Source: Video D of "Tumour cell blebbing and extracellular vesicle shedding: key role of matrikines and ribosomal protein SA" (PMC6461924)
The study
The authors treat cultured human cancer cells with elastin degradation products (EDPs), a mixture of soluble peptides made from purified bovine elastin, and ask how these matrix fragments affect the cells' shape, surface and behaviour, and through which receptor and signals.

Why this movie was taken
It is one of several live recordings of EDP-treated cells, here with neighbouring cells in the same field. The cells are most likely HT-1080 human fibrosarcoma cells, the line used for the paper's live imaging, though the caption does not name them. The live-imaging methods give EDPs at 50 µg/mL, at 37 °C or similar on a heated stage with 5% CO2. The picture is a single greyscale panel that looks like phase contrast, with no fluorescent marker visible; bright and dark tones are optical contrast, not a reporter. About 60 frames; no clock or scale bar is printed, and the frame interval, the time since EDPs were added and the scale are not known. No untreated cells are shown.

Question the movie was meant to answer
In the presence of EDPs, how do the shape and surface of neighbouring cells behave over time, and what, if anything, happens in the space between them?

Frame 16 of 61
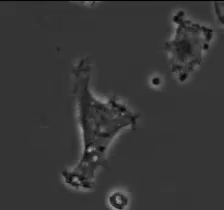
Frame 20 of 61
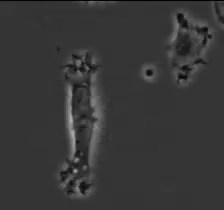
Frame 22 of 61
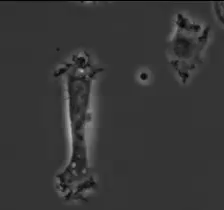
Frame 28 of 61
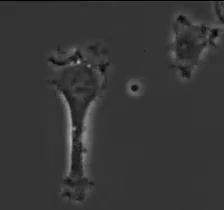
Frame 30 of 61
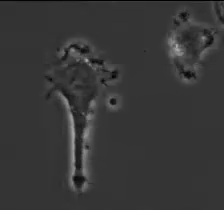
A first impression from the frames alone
Small round body leaves the neighbour's side, crosses the gap in steps and joins the central cell. Seen: the body barely moves up to frame 15, then shifts in steps, makes a large jump by frame 30, keeps close to the retracting flank (33-37), overlaps the margin and cannot be singled out by frame 41. A fixed speck in the gap rules out a field shift over frames 23-42. Inference: it may be a detached cell fragment or large vesicle carried by flow and then stuck. The mostly one-sided approach late in the sequence also allows an unseen thin tether or fibre pulled by the central cell. It is the only object in the gap that links the two cells' surroundings, but neither its origin nor uptake was seen.

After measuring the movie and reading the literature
Small free body crosses gap, joins neighbouring cell
In one clip, a particle about a micrometre wide lying between two cancer cells treated with elastin fragments jitters across the gap, sticks to one cell's edge and is lost from view; the paper already shows this with arrows, and a movie captioned as untreated also shows a loose fragment joining a cell.

What cannot be claimed comes first. This is one body in one movie. Its release, identity and uptake were not seen. The cause of its final jump is untested, and a test for medium flow was not significant when debris was found automatically (p = 0.17). Joining of a loose body to a cell is not special to EDPs on this evidence: in Video E, captioned as without EDPs, a larger fluorescent fragment comes into focus, approaches a cell and joins its margin over frames 38-72.

The observation itself is real. A round dark body, about 1.2 µm across, lies free in the gap from frame 1. In frames 3-15 it is confined. From frame 16 its steps grow from a mean of 1.8 to 5.0 px, and its spread increases like a random walk, with no significant drift. It then jumps 22.9 px toward the central cell at frame 30 and keeps a constant place beside that cell as the cell rounds up. Fixed specks rule out a field shift. It can be followed by eye to frame 40; match scores there are no better than for ordinary blebs, so late identity rests on position.

Two of the first reader's points need correction. The body does not visibly leave the neighbour, and its crossing is not one-sided: steps often reverse and do not follow the cell's movement. The best-supported account is a loosely held particle that becomes freer, meets the cell and sticks. The jump exceeds the earlier wandering, so flow or a pull by an unseen fibre remains possible for that one step.

Similar events occur elsewhere: three bodies cross between two cells in Video 4, and a fragment joins a blebbing cell in Video C, with a visible neck at one frame. None was seen in sampled frames of Videos 3 and 7.

The source paper reports the event. Suppl. Fig 4 is this sequence with arrows on this body to 770 s, the video caption calls it communication by a shed microvesicle, and the text describes binding followed in some cases by fusion or endocytosis. The body's size fits the vesicle sizes in Fig 2d. Shedding of bleb-derived vesicles of this size was already known in prostate cancer cells.

What remains is a caution about evidence: in this clip shedding and uptake are the authors' inference. The score is low.

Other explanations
1. Pulled by an unseen fibre from the central cell (about 0.2). For: the jump points at the cell; direct pulling looks plausible in Video C, where a neck joins fragment and cell at frame 66, and in Video 4 bodies come off a thin process. Against: reversing steps, no correlation with the cell, no fibre seen. Sub-resolution fibres cannot be excluded.
2. Hindered wandering alone, no flow or pull (included in the best explanation for frames 16-29). Against it for the whole path: the jump. A free 1.2 µm sphere would move roughly 35 px rms per frame (my estimate), so the body is hindered, not free.
3. Field drift (<0.03): fixed specks.
4. Uptake or fusion versus surface sticking: cannot be separated here; unseen departure between frames also remains possible.

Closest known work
PMC6461924 (source, opened): same event, arrowed. What differs: the paper reads it as shed-vesicle communication; the clip shows neither shedding nor entry.
PMC4484459 (opened, passages): large oncosomes of 1-10 µm shed from non-apoptotic blebs, with a live movie of release. Same kind and size of body; the passages read concern release, not crossing or capture.
PMC4435621, PMC12540046, PMC10718147: search openings only, not opened.
Left as new: nothing biological; only the motion measurement and the fragment capture in the captioned no-EDP movie.

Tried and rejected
Medium flow as the leading cause: weakened after the permutation test. Directed drift in frames 16-29: p = 0.09. Correlation of body with cell steps: none clear. Template tracking past frame 41: jumps to unrelated structures. Match score as proof of identity: blebs score up to 0.86. EDP dependence of capture: contradicted by Video E, if its caption is right; Video E frame 1 matches frame 81, so it is out of order and frame 1 was not used. Literature searches for filopodial capture or phase-contrast pick-up found no closer case.

